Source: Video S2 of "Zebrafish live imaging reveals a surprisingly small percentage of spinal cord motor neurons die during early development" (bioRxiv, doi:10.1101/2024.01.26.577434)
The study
The authors made transgenic zebrafish, Tg(mnx1:sensor C3), whose motor neurons express a FRET sensor for caspase-3, an enzyme activated in apoptosis, and used them to look for motor neuron apoptosis in live, anaesthetised embryos and larvae during normal development.

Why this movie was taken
It is one of two time-lapse recordings made to follow the sensor in motor neuron cell bodies (in the spinal cord) and axons (extending into muscle). No death-inducing treatment is described. Confocal imaging with 458 nm excitation; the CFP channel (shown blue) and YFP channel (shown green) are merged. Green means intact sensor, caspase-3 not active; blue means sensor cut by active caspase-3. Single panel, 12 frames. The printed clock gives developmental time after fertilization, from 30 h 45 min to 31 h 40 min, so about 5 min per frame if evenly spaced. Scale and whether frames are projections are not stated.

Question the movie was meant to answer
Does the sensor colour or the shape of any motor neuron change over this period, and if so where in the cell and how fast?

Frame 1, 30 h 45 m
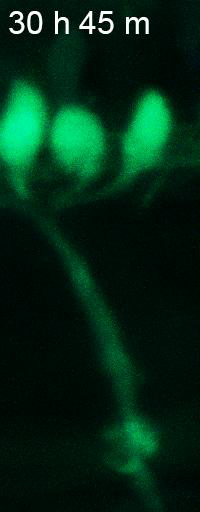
These motor neurons lie in the ventral spinal cord of a zebrafish embryo a little over a day old, when they are wiring up the trunk muscle. Three brightly labelled cell bodies sit in a row, each tapering ventrally into a process. The processes converge toward what is probably a shared exit point, from which an axon, or a tight bundle of them, runs ventrally into the muscle. Their large size and this layout suggest primary motor neurons, though no marker here identifies the subtype. Partway along, the axon swells and puts out short side projections, then continues ventrally, so this is not its tip. It may be a choice point or early branching site, such as the one known near the horizontal myoseptum.

The mnx1 promoter drives sensor C3, in which CFP passes its energy to a linked YFP. Active caspase-3 cuts the linker, so YFP emission falls and CFP emission rises. The recording tests whether any neuron activates this executioner protease in normal development, when some neurons are expected to be lost.

For now, YFP emission dominates in all three cell bodies and along the axon, so the sensor is largely intact. The smooth somata and continuous axon show no shrinkage, blebbing or fragmentation, giving a healthy baseline.

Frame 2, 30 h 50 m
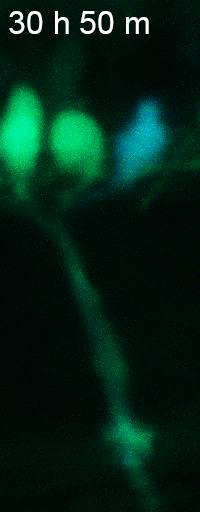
One motor neuron, at the end of the row, has switched on caspase-3, apparently starting apoptosis while its neighbours stay alive. Within 5 minutes its soma has gone from YFP- to CFP-dominated emission: the CFP/YFP signal ratio has more than doubled, as expected if active caspase-3 has cut most of its sensor, and the shift reaches into its proximal process. In other cells, effector caspases also fire within minutes, because mitochondrial release of cytochrome c and caspase feedback make activation nearly all-or-none; that is probably the case here, though the trigger is not visible.

The soma's dorsal end has narrowed into a knob, probably early cortical contraction. The neighbours' ratio has hardly changed, which argues against general bleaching.

The axon bundle has shifted in the same interval. From exit to swelling its CFP/YFP ratio has risen by a quarter to two-thirds, and near the swelling CFP has brightened while YFP has not fallen to match; beyond the swelling nothing has changed. YFP still dominates, so the dying cell's axon probably runs with living ones and ends at the swelling. Caspase-3 was therefore probably active along that axon almost as early as in the soma. An axon ending here would suit VaP, a primary motor neuron whose axon stops at the horizontal myoseptum and which typically dies in the embryo (PMC3189217), but that identity is a guess.

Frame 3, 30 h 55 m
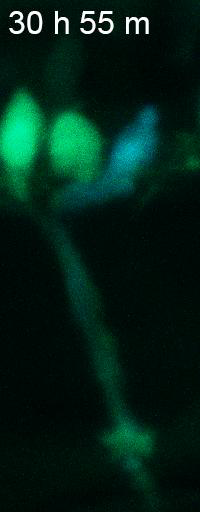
The dying motor neuron is now collapsing, and cleaved sensor has become prominent in its proximal process. Its soma has drawn out into a slanted spindle: the dorsal end is thinner and dimmer, the signal is concentrated lower down, and the process running beneath its neighbour toward the axon exit has become broader and brighter in CFP. Cytoplasm is probably being squeezed ventrally as the cortex contracts. In other apoptotic cells, caspase cleavage activates ROCK1, which drives such actomyosin contraction (PMC11139034), but a slight focus change could add to the effect.

The upper axon has shifted further toward CFP than 5 minutes ago, while the swelling, where the ratio had already risen, has become slightly more YFP-dominated again, with CFP-rich spots beside it. This mixture supports the idea that the dying cell's axon runs bundled with living ones. Because the axon near the swelling shifted no later than the stretch near the cord, a simple spread of cleaved sensor from the soma does not explain the whole axon; caspase-3 acting locally fits better there, while cytoplasm pushed out of the soma may be adding to the upper axon now.

Both neighbouring somata keep their YFP signal, so activation remains confined to one cell. No fragmentation is visible yet.

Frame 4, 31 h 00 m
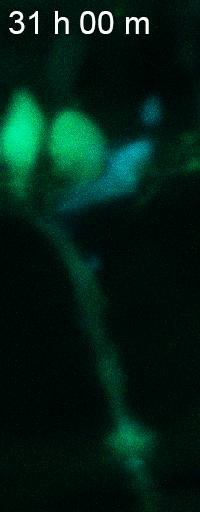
The dying motor neuron has begun to break apart, 10 to 15 minutes after caspase-3 switched on. Its dorsal knob has pinched off as a small, rounded, CFP-rich piece with a dark gap beneath it, probably an apoptotic body, although a thin or out-of-focus tether could remain. The rest of the soma has shortened and slumped ventrally against its neighbour, merging with the thickened proximal process. Continued cortical contraction probably drives both changes, and the severed piece's CFP signal suggests its membrane still holds cleaved sensor.

A small CFP-rich bud now projects from the upper axon, perhaps a bleb or fragment of the dying axon. The axon shaft just below it looks somewhat more YFP-dominated than 5 minutes ago, but from the exit to the swelling the bundle still carries a higher CFP/YFP ratio than at the start, beyond the slow drift seen in the living somata. Cleaved sensor therefore persists in the bundle, as expected because cleavage is irreversible; the local dip may mean that the dying axon has thinned or moved slightly out of focus there.

Both neighbours stay YFP-dominated and intact; the slight CFP on the nearer one's flank is probably optical overlap.

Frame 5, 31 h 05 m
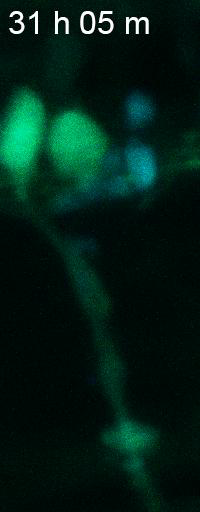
The dying motor neuron's cell body is now breaking into separate pieces. The slanted mass from the last frame has resolved into a compact, CFP-rich ovoid standing clear of its neighbour, with only dim, patchy cleaved sensor left in the proximal process. The process has probably thinned or begun to fragment as cortical tension rounded up the remaining cytoplasm, so my idea of steady ventral squeezing no longer fits well. The dorsal piece is larger and rounder and carries about 70% more CFP signal, which swelling alone would not add; it may be turning into focus or still receiving cytoplasm, since a faint wisp from the ovoid points toward it. Both pieces still hold cleaved sensor, so their membranes are probably largely intact.

The upper axon looks more uneven, with bulges and a CFP-tinged stretch, while the bud beside it has dimmed and now lies nearer the cord. A bud that shifts along the axon within 5 minutes could be a piece of the dying axon working loose, and the unevenness could be its early beading, but YFP still dominates the bundle. Both neighbouring somata remain YFP-dominated and whole, so death has not spread.

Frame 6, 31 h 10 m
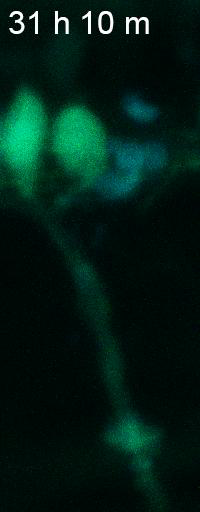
The dying motor neuron's remains are still actively changing shape. Within 5 minutes the compact ovoid has given way to a dimmer, lobed mass, with one lobe reaching away from the neighbouring soma and another curving beneath a dark hollow. Continued cortical contraction and blebbing probably drive this, so I was too quick to call the ovoid a separate, rounded-up piece. The hollow could be a vacuole, the condensed nucleus or an unlabelled cell pressing in. A phagocyte could be deforming the debris, but none is labelled.

The dorsal fragment has flattened into a slanted bean, which argues against steady swelling. Spreading, focus change or some sensor leakage could explain the dimmer CFP, but the fragments still hold cleaved sensor, so wholesale lysis is unlikely.

Little cleaved sensor now links the mass to the axon exit. In place of the bud, a faint CFP-rich speck stands clear of the upper axon, nearer the cord, so the bud was probably a fragment of the dying axon rather than a living branch. The bundle and both neighbouring somata remain continuous and YFP-dominated, so the surviving neurons appear unaffected.

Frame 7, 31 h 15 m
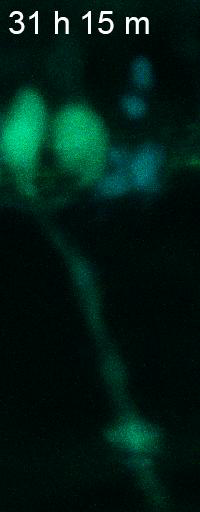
The dying motor neuron is breaking into smaller apoptotic bodies, 25 to 30 minutes after caspase-3 switched on. Where there was one slanted bean dorsally, there are now two smaller, rounded CFP-rich pieces, one lying further dorsally. The bean may have divided, but the pair together carries about a third more CFP signal than the bean did, so at least part of the second piece has probably come into focus. The lobed mass below has drawn apart into a tall ovoid away from the neighbour, a ventral lobe and a dim remnant against the neighbour's flank, perhaps still joined by thin bridges. The dark hollow has opened into a gap between these lobes, so a vacuole or nucleus now seems less likely.

Residual cortical tension could pinch and round the pieces; surrounding cells may also be pushing or carrying them, though the lower dorsal piece has barely moved from where the bean lay. In zebrafish embryos, neural crest cells as well as early macrophages can engulf neural debris; no phagocyte is labelled here.

Both neighbouring somata remain YFP-dominated and intact. The axon bundle stays continuous, with a faint CFP tinge along its upper part but no clear fragmentation.

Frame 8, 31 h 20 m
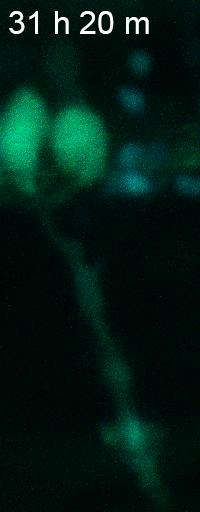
The dying motor neuron's remains are now scattering as separate apoptotic bodies, about 30 to 35 minutes after caspase-3 switched on. The tall ovoid has gone, leaving a compact, brighter ventral piece with two dimmer rounded pieces above it, and a dark gap has opened along much of the neighbour's flank. A further CFP-rich body has appeared at the same ventral level, almost a soma's width away and cut by the edge of the imaged field. It may be a piece of the ovoid carried there, but it could also have come into focus or belong to another dying cell.

Both dorsal bodies have moved further dorsally while the neighbouring soma has not, so tissue drift does not explain their movement. Contraction within detached pieces could not easily carry them apart either, so transport by surrounding cells or an unlabelled phagocyte now seems more likely. Their retained sensor suggests largely intact membranes.

Both neighbours remain YFP-dominated. The axon is knobbly but continuous, and a faint CFP-rich bud again stands beside its upper part, perhaps another remnant of the dying axon. Its swelling has narrowed while keeping short projections, perhaps living branches remodelling.

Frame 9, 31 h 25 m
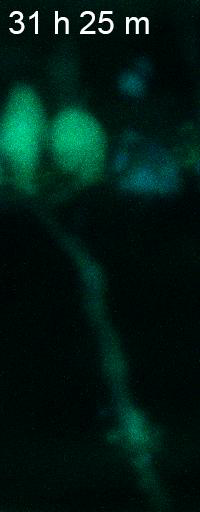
The dying motor neuron's remains are still being rearranged, 35 to 40 minutes after caspase-3 switched on. The compact ventral piece has become a broad, dimmer patch of cleaved sensor with fainter pieces along the neighbour's flank. The separate body at its level is moving out of view: only a sliver remains at the edge of the imaged field, apart from the patch, so it has not visibly rejoined the other debris. The lower dorsal fragment has moved about a fifth of a soma length further dorsally and now touches its partner, which has dimmed.

Pieces moving in different directions within 5 minutes beside a stationary neighbour fit handling by surrounding cells or a phagocyte better than contraction within each piece, although depth changes cannot be followed in these images. The fragments share much the same CFP/YFP balance, so the sensor gives no sign yet that any of them sits in an acidic compartment.

Both surviving somata stay YFP-dominated and keep their width. The upper axon has a knobbly, CFP-tinged stretch, so remnants of the dying axon may persist within the continuous bundle.

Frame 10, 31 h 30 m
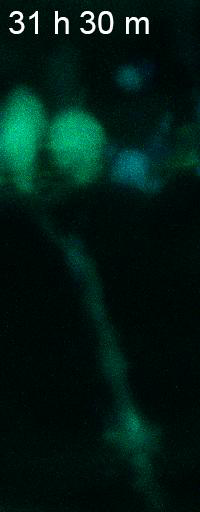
The dying motor neuron's remains are still being remodelled 40 to 45 minutes after caspase-3 switched on, now gathering mainly into one body. The broad ventral patch has become a brighter, rounded CFP-rich mass closer to the surviving neighbour, with a short ventral tail and a faint wisp reaching dorsally. The small body on the neighbour's flank is no longer distinct and may have joined this mass. Pieces packed together inside a phagocyte could explain the rounding, but so could one fragment rounding up or turning into focus.

The main dorsal body has edged slightly further dorsally. Its faint partner has changed in kind: it has lost about three-quarters of its YFP signal but only a third of its CFP, so it now looks far more CFP-rich than any other fragment. Focus change or leakage should dim both together. YFP is usually quenched by acid more readily than CFP, so this fragment may have entered an acidifying phagosome, but at such low signal that is a guess.

Both surviving somata remain YFP-dominated. On the still-continuous axon bundle, one flank of the upper stretch carries a CFP tinge, perhaps a remnant of the dying axon lying against living ones.

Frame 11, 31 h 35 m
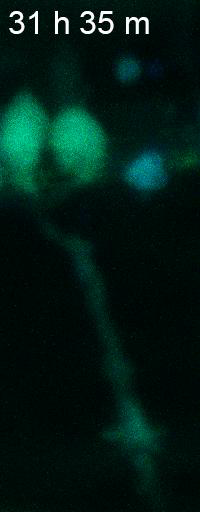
The dying motor neuron's remains are compacting into one main body, 45 to 50 minutes after caspase-3 switched on. The ventral mass is now brighter and rounder in outline; its tail and dorsal wisp have gone while its total CFP signal is almost unchanged, which suggests the same material drawn together. It has shifted away from the surviving neighbour, reversing its last movement. The neighbour stayed in place, so surrounding cells are probably moving the debris. Pieces packed into a phagocyte would fit, but retraction of the lobes or a focus change could also contribute. Its strong signal argues against lysis or advanced digestion.

The main dorsal body has again edged dorsally. Its faint partner is still beside it and still nearly without YFP, so the selective loss was not a one-frame flicker; an acidified or partly digested fragment remains possible.

The upper axon keeps its CFP tinge on the same flank at the same level, so a remnant of the dying axon may be lodged there. The bundle remains continuous and both neighbouring somata stay YFP-dominated, so caspase-3 activation has not visibly spread to them.

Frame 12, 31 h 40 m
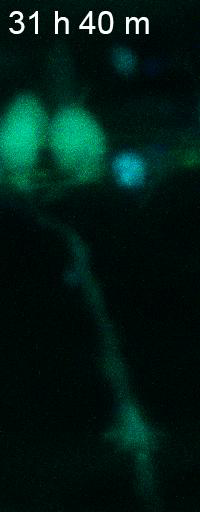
The dying motor neuron has been reduced to compact apoptotic bodies, 50 to 55 minutes after caspase-3 switched on. Its main remnant covers about a fifth less area and is about a fifth brighter at its peak with little change in total CFP, which fits condensation of the same material, though refocusing could contribute. It has moved back toward the surviving neighbour, which stayed still, so surrounding cells or an unlabelled phagocyte may be jostling it rather than carrying it steadily away. The main dorsal body keeps edging dorsally beside its faint, YFP-poor partner. Cleaved sensor remains, so clearance is unfinished, but the debris in view holds only about half the CFP signal it had when caspase-3 fired; some has left the field or focus or been lost.

A small CFP-tinged bud now projects from the upper axon at the level and on the flank that carried the CFP tinge in recent frames, opposite the earlier bud. It is probably a remnant of the dying axon bulging or detaching, though a living side branch remains possible.

Over the whole movie, sensor in the soma and in part of the axon bundle changed within 5 minutes, and the soma broke up over the next half hour. Both neighbouring somata and the axon bundle stayed YFP-dominated, so one neuron alone visibly died.

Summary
Motor neurons in this embryonic zebrafish spinal cord send processes from their cell bodies to a common exit and on into muscle as an axon bundle. Caspase-3 cuts sensor C3 irreversibly, so a switch from YFP- to CFP-dominated emission reports activation of this executioner protease. At 30 h 45 min all three somata were YFP-dominated and smooth. By 30 h 50 min one had become CFP-dominated and its dorsal end had narrowed, and the axon bundle had shifted part-way toward CFP as far as its swelling. The soma slumped toward its proximal process at 30 h 55 min and shed a dorsal piece by 31 h 00 min, probably through actomyosin contraction, as in other apoptotic cells. Between 31 h 05 min and 31 h 25 min the rest became lobed and broke up, and some pieces moved apart, one toward the field edge. By 31 h 40 min one compact, bright body and smaller dorsal remnants persisted, so clearance was incomplete. The two neighbouring somata stayed whole and YFP-dominated, and the axon bundle remained continuous.

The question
Yes: one of three motor neurons changed both sensor state and shape. Its soma's CFP/YFP ratio more than doubled between 30 h 45 min and 30 h 50 min and stayed there, so cleavage was essentially complete within one 5-minute interval. The axon bundle changed in that same interval: its ratio rose by a quarter to two-thirds from exit to swelling, against about 2% in the living somata, and not beyond the swelling. The shift was partial, probably because living axons share the bundle, and it persisted above the somata's slow drift. Shape change was visible at 30 h 50 min, a separate piece at 31 h 00 min and extensive fragmentation by 31 h 15 min. CFP-rich buds beside the upper axon (31 h 00 min to 31 h 10 min, 31 h 20 min, 31 h 40 min) are probably bits of the dying axon. Five-minute sampling cannot show whether activation began in soma or axon, or whether cleavage preceded contraction.

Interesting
First, the sensor shift stops at the swelling, which suggests that the dying axon ended there. The primary motor neuron VaP occurs in about half of hemisegments, has an axon that stops at the horizontal myoseptum, and typically dies in the embryo, while its partner CaP grows on ventrally (PMC3189217). The dying cell may be a VaP; confidence is moderate at best, because the swelling is not proven to lie at the myoseptum. Single-cell dye labelling before death would test this. The upper shaft also became thinner and lost about two-thirds of its YFP signal, against about a quarter in the somata, as expected if one axon left the bundle, though focus could contribute.

Second, the main dorsal body moved about two-thirds of a soma length dorsally from 31 h 00 min to 31 h 40 min beside a stationary neighbour, and its faint partner lost most of its YFP but kept CFP from 31 h 30 min. Engulfment and acidification could explain both; the movement is fairly sure, the cause is not. Labelled macrophages, neural crest and neuroepithelial membranes, imaged as full stacks with an acid-sensitive marker, would test this.

Third, the surviving somata dimmed in YFP and their CFP/YFP ratio drifted slowly and steadily upward. Surviving neurons in the companion movie drift in the same way, so YFP bleaching, which frees CFP emission, is much likelier than weak sublethal caspase activity. A cleavage-resistant sensor under identical illumination would settle it.

